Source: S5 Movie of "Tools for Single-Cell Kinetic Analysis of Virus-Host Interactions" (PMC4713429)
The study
The authors build a microwell-array device and open-source image-analysis software to follow viral and host gene expression over time in individual cells infected with vesicular stomatitis virus (VSV), and compare it with flow cytometry and microscopy of ordinary cultures.

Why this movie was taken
It is the example time-lapse from the microwell experiments. PC3-IFIT2 human prostate cancer reporter cells were infected in suspension with VSV-M51R, whose matrix-protein mutation disrupts the virus's block on host transcript export, then seeded at random into a grid of microwells sealed with a glass lid. Wells may hold no cell, one or several. Blue: Hoechst 33342, nuclei. Red: DsRed-Express DR encoded by the virus, reporting viral protein production. Green: ZsGreen under the IFIT2 promoter, reporting host innate immune activation. Single field, 4X objective; the clock gives hours post infection (hpi), 1.70 to 26.28. The text says imaging every 30 min; the clock and 60 frames suggest about 25 min. No scale bar is visible in the frames seen.

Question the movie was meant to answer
How do the viral and host reporters, and the cells themselves, change over time in physically isolated infected cells, and how much do cells differ?

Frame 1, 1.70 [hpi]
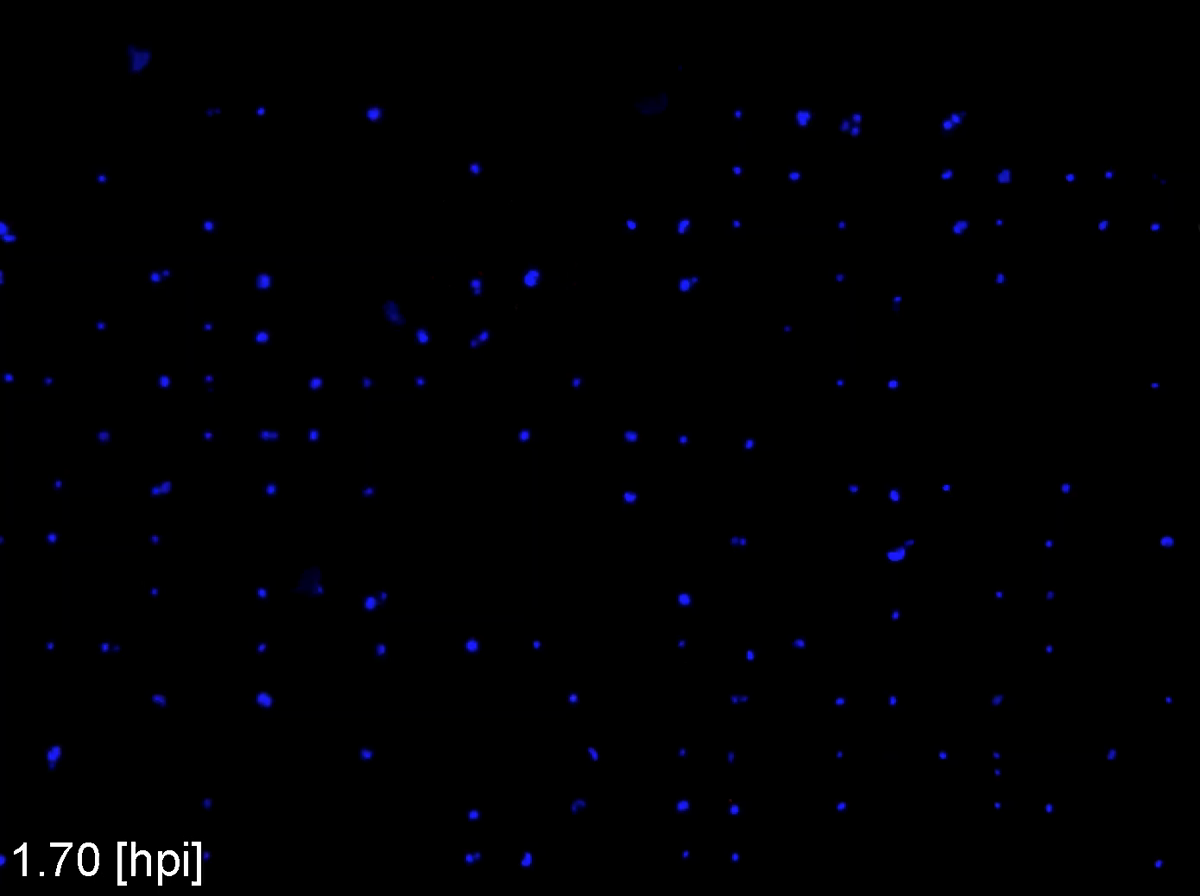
The cells here are human prostate cancer cells, each carrying VSV-M51R and most now cut off from their neighbours, so each well can run its own contest between virus and host. VSV normally enters by endocytosis and releases its genome into the cytoplasm, where the viral polymerase it carries makes mRNA and later copies the genome. DsRed will report when that yields viral protein. Host sensors such as RIG-I detect viral RNA and activate IRF3, which can switch on IFIT2 directly as well as through secreted interferon (IFIT2/ISG54 is an IRF3 target gene [PMC1933455]); ZsGreen reports that switch. Wild-type matrix protein suppresses host transcription and mRNA export, and host translation falls with them; M51R is defective in all three [PMC3460625], so the response has a chance to be expressed. Sealed wells should also limit interferon and virus passing between cells, exposing differences that a culture would average out.

At 1.70 hpi neither reporter is clearly detectable, and Hoechst-stained nuclei are essentially all that shows. This fits the early phase, when entry and first transcription are probably under way but too little fluorescent protein has accumulated and matured; it does not show which cells are infected. Random seeding has left wells empty, with one nucleus or with small clusters. Nuclei already differ in size and Hoechst brightness, probably reflecting DNA content, dye uptake, cell condition and focus.

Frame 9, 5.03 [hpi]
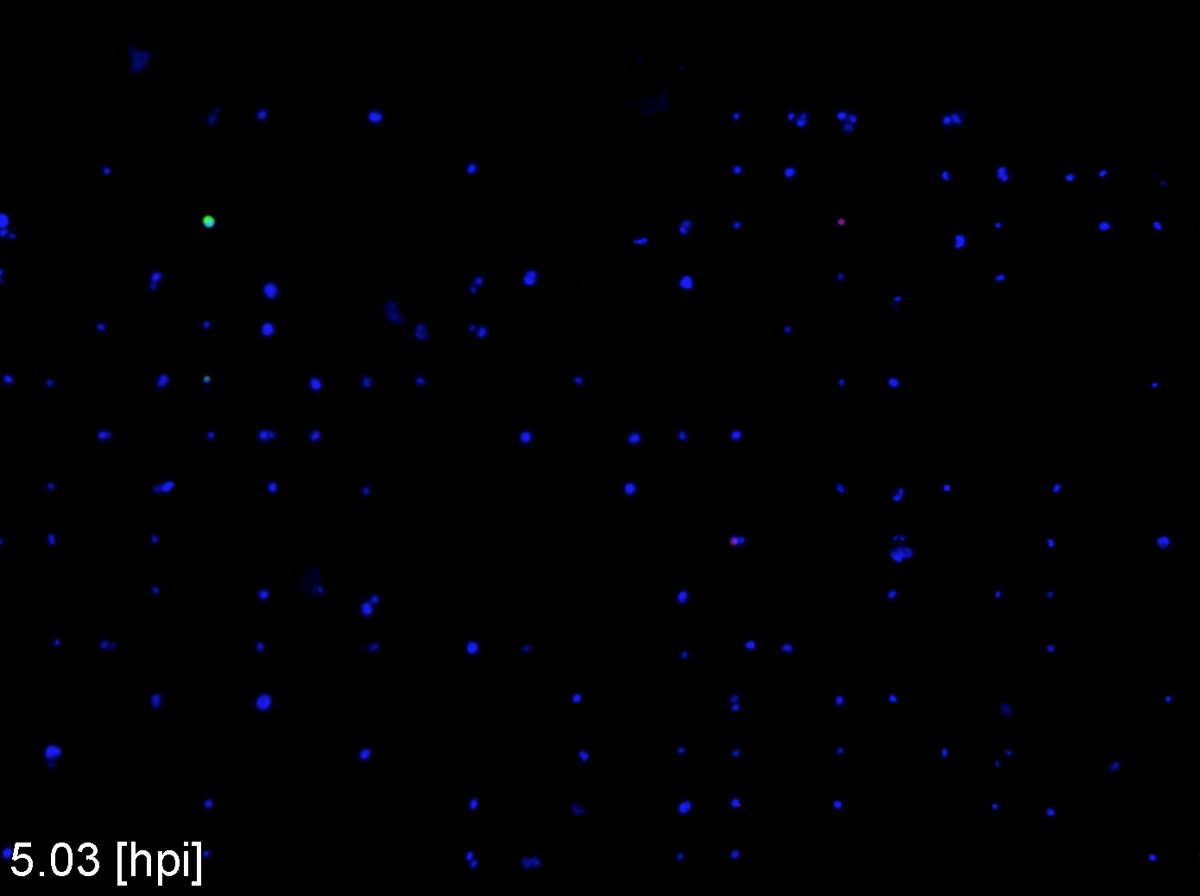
The first cells have crossed the detection threshold, and virus and host signals have emerged in different cells. One isolated cell lights up with ZsGreen by 4.20 hpi and brightens sharply by 5.03, when a second, dimmer ZsGreen cell is clear in another well of the same column. DsRed now shows faintly in two other cells, one alone and one beside a partner still without it, so cells sharing a well also differ. Because both proteins must mature, transcription and translation began earlier than the glow.

The ZsGreen cells lack clear DsRed; they may have sensed viral RNA while making little viral protein, perhaps through defective genomes or weak replication, or DsRed may simply lag. Such an early response in an isolated cell suits direct induction of IFIT2 by IRF3, since no neighbour shares its well to supply interferon.

Most cells remain reporter-silent, whether uninfected or slower. Nuclei shift within their wells, with no clear wave of death.

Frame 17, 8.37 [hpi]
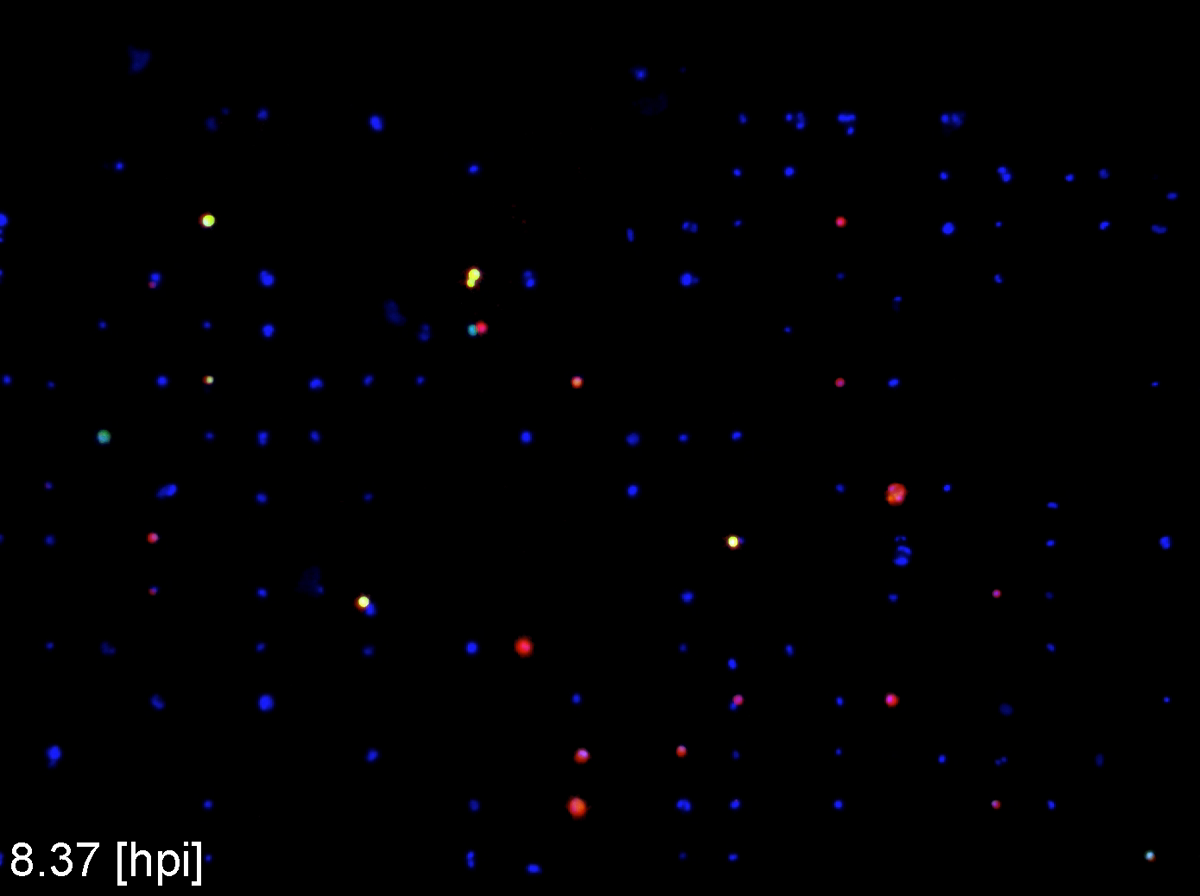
Viral gene expression is now spreading through the infected population, and in some cells the host response follows within about an hour. Roughly two dozen cells carry DsRed, which keeps brightening in many of them, probably as newly copied genomes serve as extra templates for transcription. The early DsRed cell with a silent partner adds ZsGreen from about 6.3 hpi and is bright in both by 6.7. In another shared well one cell shows DsRed by 5.87 and its partner by about 6.7; both then add ZsGreen and are strong in both by 7.95.

The two early ZsGreen cells have since gained DsRed, so their viral protein lagged; lasting weak or defective replication no longer fits. The dimmer of them already loses some ZsGreen after about 6 hpi while DsRed holds, so the host signal can be transient. Another isolated cell goes ZsGreen-first from 7.95, with DsRed by 8.37. Host and virus can therefore lead in either order, even with M51R.

Many cells remain mainly DsRed-positive, including one of the earliest, so they may sense poorly, be suppressed or lag. In one shared well a DsRed cell's neighbour switches on ZsGreen alone at 8.37; local interferon could explain this, but so could its own infection. Most cells are still silent.

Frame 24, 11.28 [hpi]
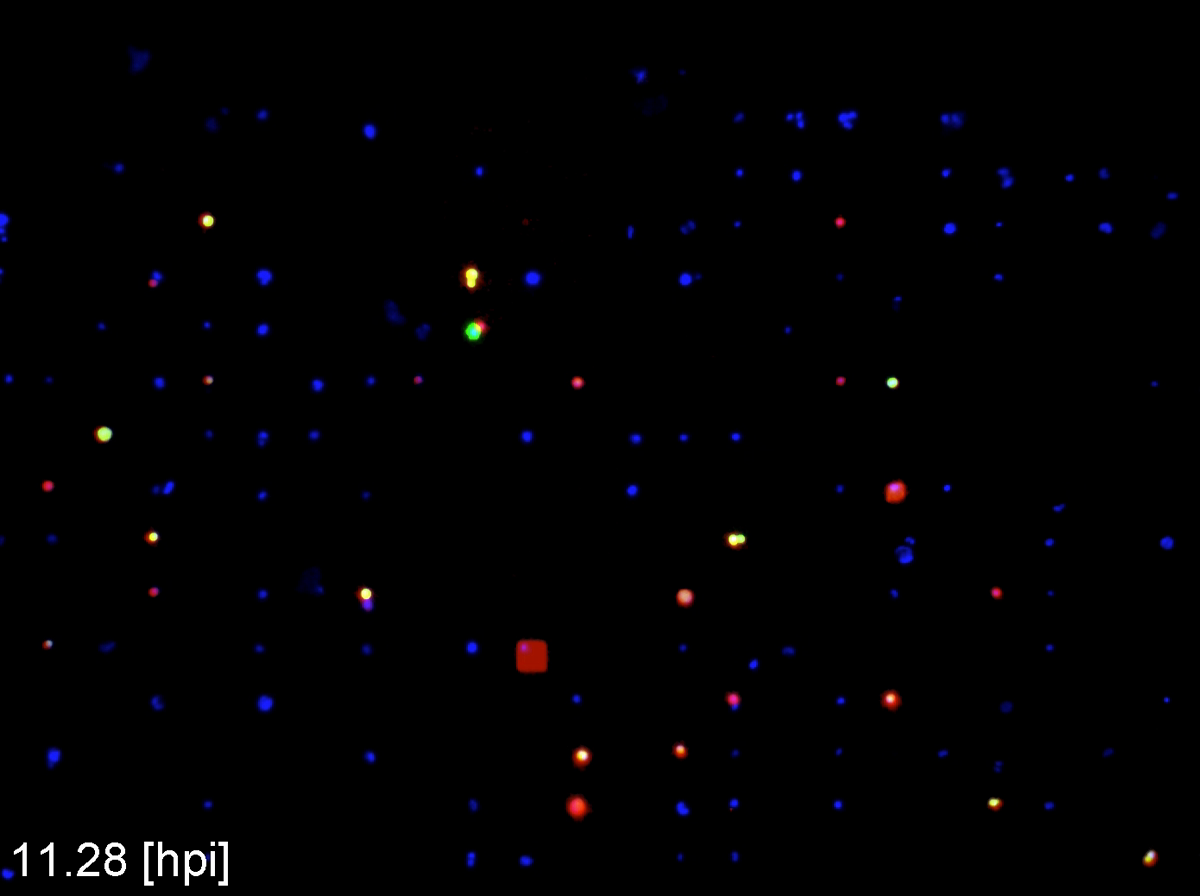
The infection has now killed a cell, while the host response catches up in several others. A strongly DsRed-positive cell with little ZsGreen becomes irregular and lobed by 9.6 hpi. At 10.87 its DsRed floods the square well around a body that is still brighter, and by 11.28 the pool is even, so the membrane has failed and soluble protein has drained out over two frames, while Hoechst-stained nuclear material stays at one corner. The sealed well holds the contents, and the cell in the next well stays silent. In other cells VSV triggers apoptosis; here blebbing followed by secondary lysis is likely, but the death pathway is not shown.

Several DsRed cells have added ZsGreen, whereas an isolated cell switches ZsGreen on from about 8.8 hpi before any clear DsRed. The host signal is not permanent: the dimmer of the two first ZsGreen cells has lost about 40% of its displayed ZsGreen since 8.37 while its DsRed barely changes. The DsRed cell's ZsGreen neighbour is now intense, still without clear DsRed of its own, and a second doubly positive cell's partner lights ZsGreen from about 10.0. Both suggest interferon passing within wells, though an own infection with lagging DsRed remains possible.

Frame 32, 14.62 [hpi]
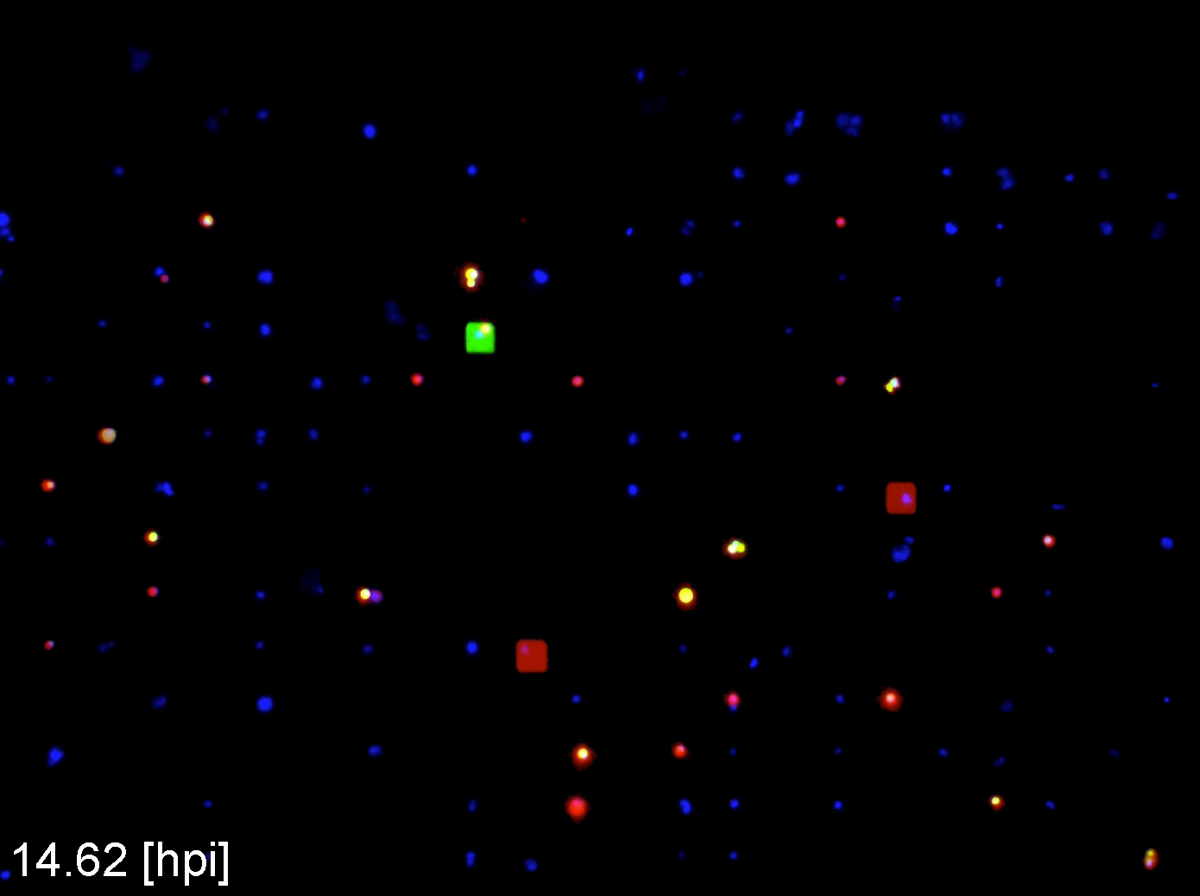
Cell death is now reaching both kinds of responder. A large DsRed cell, which reached its full swollen size by about 9 hpi and then rounded up, holds its contents for some five hours without swelling further, then ruptures between 14.20 and 14.62, flooding its well with DsRed. Its membrane therefore fails quickly after a long stable phase, not at the end of progressive swelling. In the same interval the intense ZsGreen cell lyses beside its DsRed partner, releasing ZsGreen with no detectable DsRed. Some six hours without clear DsRed weakens the idea that its viral protein merely lagged. Interferon-driven or IFIT2-promoted apoptosis, known elsewhere, or poorly productive infection might explain its death. Its partner remains a compact spot.

The isolated cell that switched on ZsGreen at about 8.8 hpi, now doubly positive, becomes lobed from about 13.4 hpi, suggesting blebbing but not yet death. Meanwhile an isolated DsRed cell adds strong ZsGreen by 12.12, needing no neighbour, and a previously silent cell gains DsRed from about 12.5, so slow infections are still emerging.

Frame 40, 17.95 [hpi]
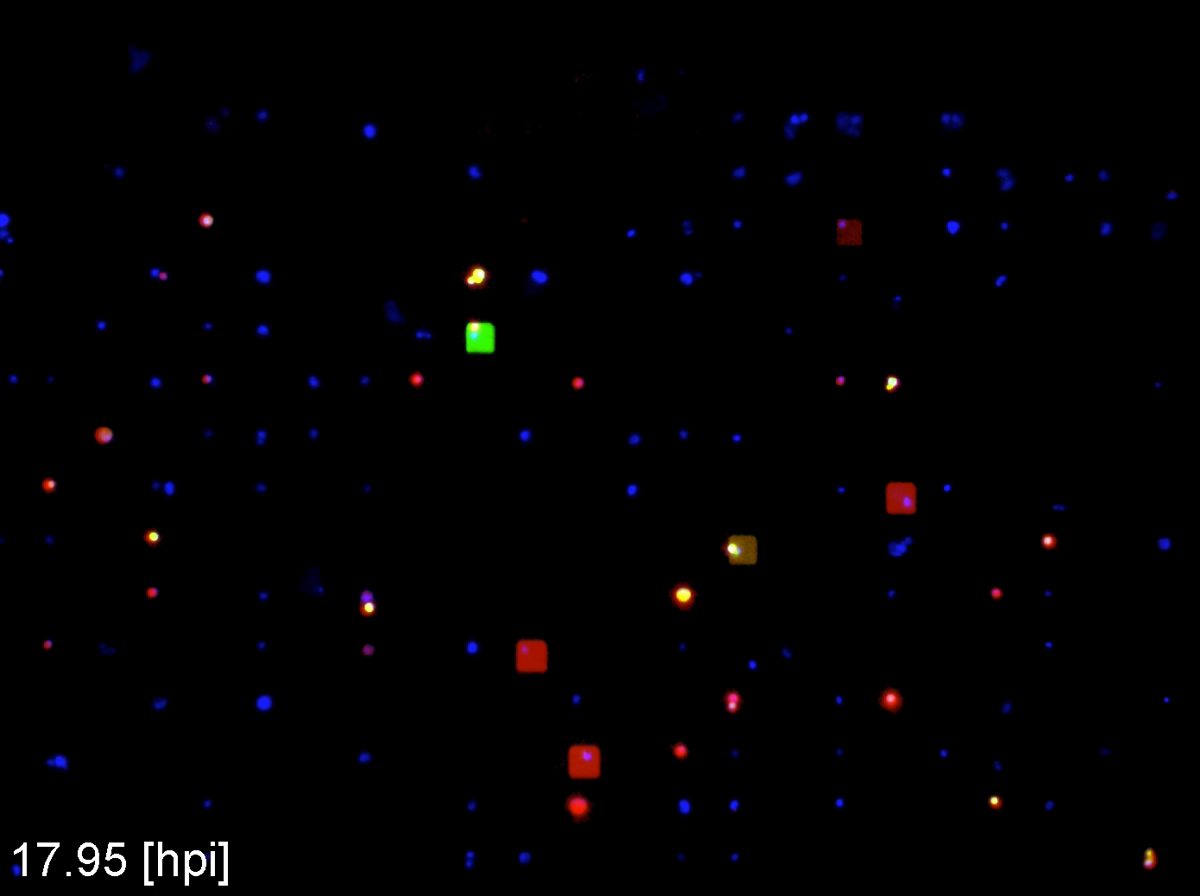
Lysis now claims cells across a wide range of reporter levels. Three wells flood between 15.87 and 16.28 hpi: one of the two first DsRed cells, small, solitary and never ZsGreen-positive, releases a dim DsRed pool; a doubly positive cell releases mostly DsRed; and in a shared well one of the two bright cells releases both reporters while its partner stays intact. So neither high viral protein nor an absent host response is needed for death. Their timing may be chance, or a shared stress on fragile cells.

Released DsRed in the older lysed wells hardly fades. The DR tag marks it for proteasomal degradation, which probably stops once the dead cell loses ATP.

The host signal is now fading widely: at least six doubly positive cells lose ZsGreen while DsRed changes little, including both of the first ZsGreen cells. Released ZsGreen in the newly lysed shared well stays steady, so bleaching is an unlikely cause; living cells are probably degrading ZsGreen faster than they replace it. Viral shutoff could stop replacement, although M51R is defective in it [PMC3460625], or IFIT2 transcription may simply have ended. Elsewhere, an isolated cell gains faint DsRed from about 15.9 hpi, a slow infection, and a DsRed cell's partner turns on DsRed, then weak ZsGreen, consistent with either spread within the well or delayed infection. Most other cells stay silent, even beside lysed wells.

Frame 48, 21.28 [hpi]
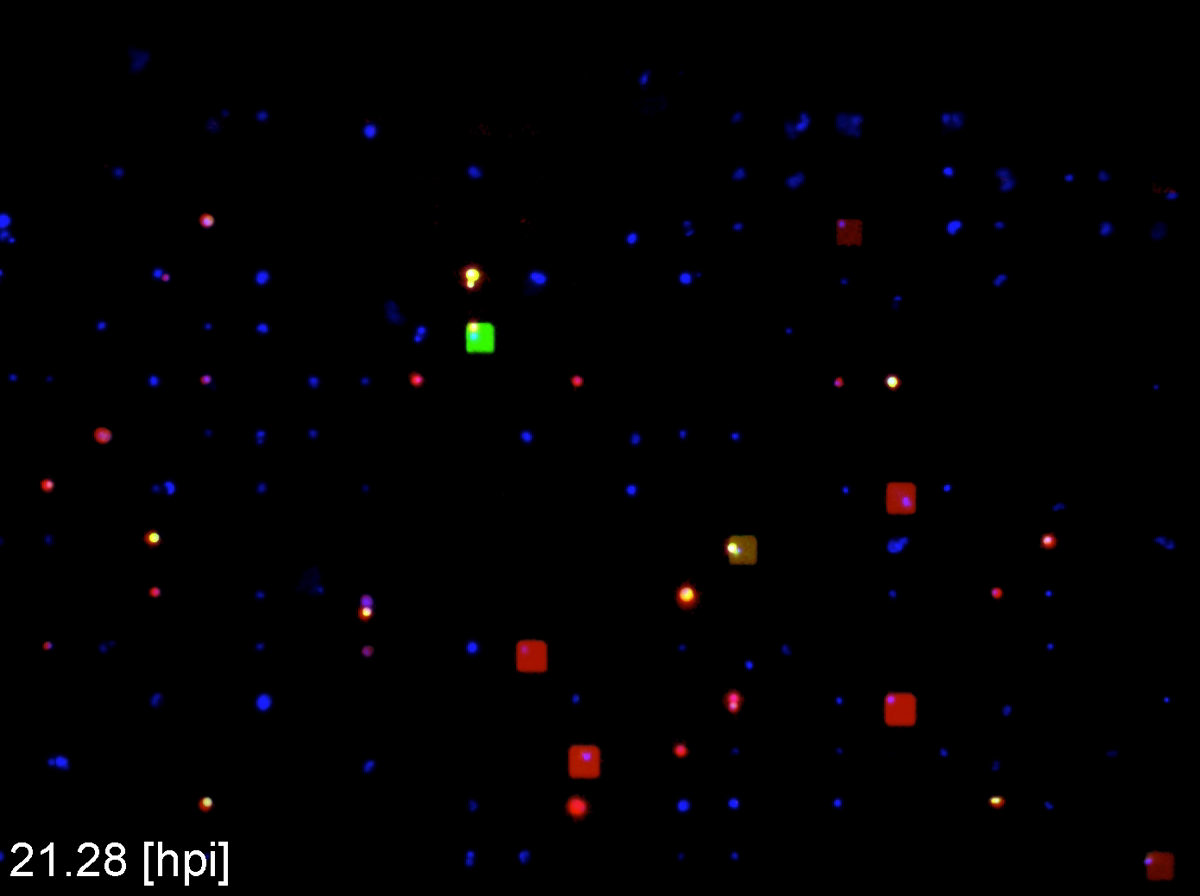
Death, recovery of shape and new infection overlap late in the experiment. Two infected cells in distant wells lyse between 19.62 and 20.03 hpi: a large, solitary, strongly DsRed-positive cell whose earlier ZsGreen had been fading, and an irregular, doubly positive cell or pair whose pool is dim and almost entirely DsRed. Its ZsGreen may have been lost during dying, retained in debris or diluted below display. This second cluster of lyses within a single interval makes a shared stress on already fragile cells somewhat more plausible, though chance remains possible.

The isolated doubly positive cell that had been lobed since 13.4 hpi draws its lobes back and is compact again by 19 to 20 hpi, still bright in both reporters. Blebbing therefore does not commit a cell to prompt lysis.

Meanwhile, a long-silent, apparently isolated cell shows faint DsRed from about 18.4, adds ZsGreen by 20.03 and is bright in both by 21.28. This three-hour course falls within the range of early responders, so the delay probably lies before detectable expression, in entry or initial replication; early steps of VSV replication are known to be delayed in PC3 cells [PMC12846485].

The large doubly positive cell shifts further toward DsRed, consistent with waning host-protein replacement. Most other silent cells remain silent.

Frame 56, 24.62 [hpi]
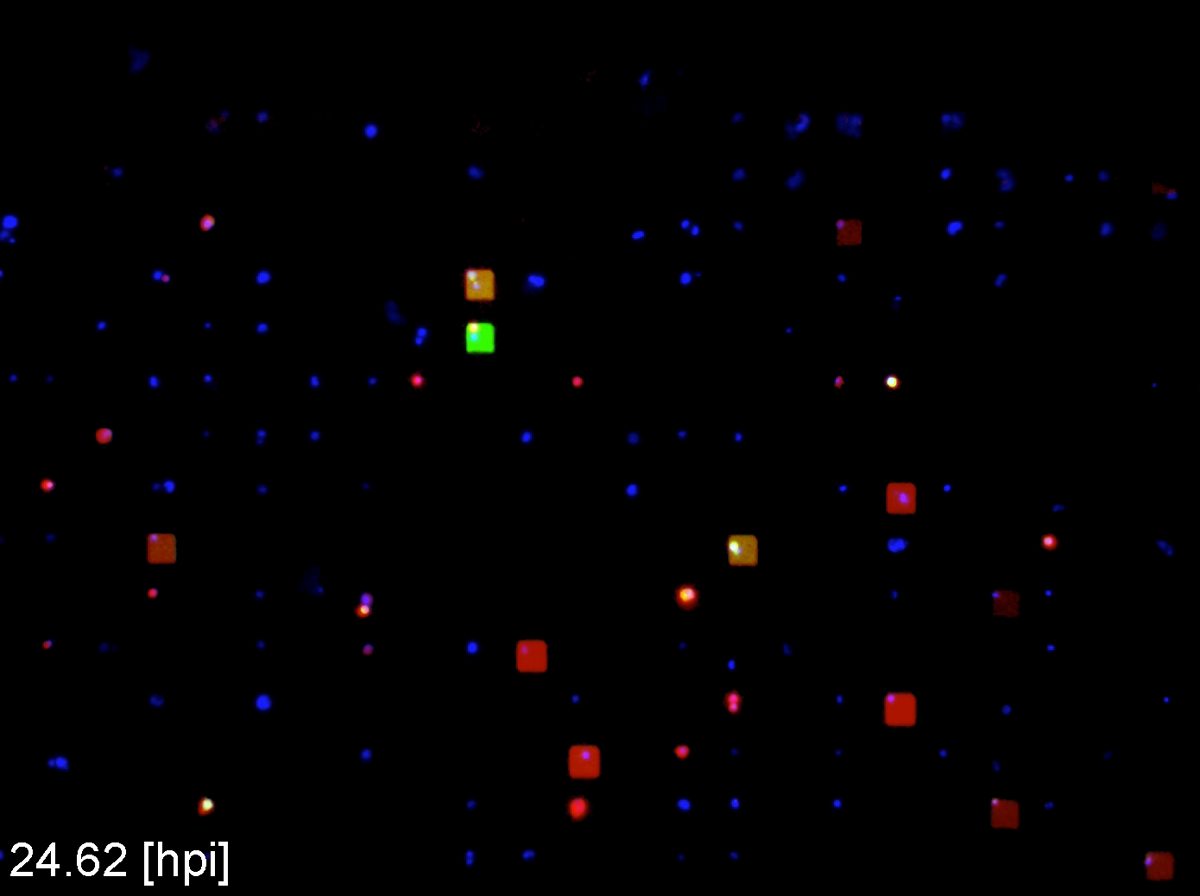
Lysis now removes more of the dual responders, and partners sharing a well die separately. By 22.12 hpi an isolated doubly positive cell has lysed, and by 22.53 one cell of a bright, doubly positive pair ruptures, releasing a dim, mostly DsRed pool. Its partner holds out until after 23.37, then floods the well with both reporters by 23.78. Exposure to the same medium therefore does not set a common time of death. Between 23.78 and 24.20 two distant cells lyse together, one DsRed-only and one doubly positive. This coincidence still hints at shared stress, but the other three lyses fall in separate frames and weaken it.

Both isolated doubly positive cells leave pools dominated by DsRed. Bright compact cells saturate the display and dilution may push released ZsGreen below it, so neither cell nor pool gives the true reporter balance.

In a well where one cell lysed earlier, the pool brightens by 24.62, so its partner is probably leaking. The second cell ever to show ZsGreen, by now only weakly DsRed-positive, loses its DsRed between about 21.7 and 23.4 hpi and keeps its nucleus, through reporter degradation or leakage too dilute to see. Most silent cells stay silent.

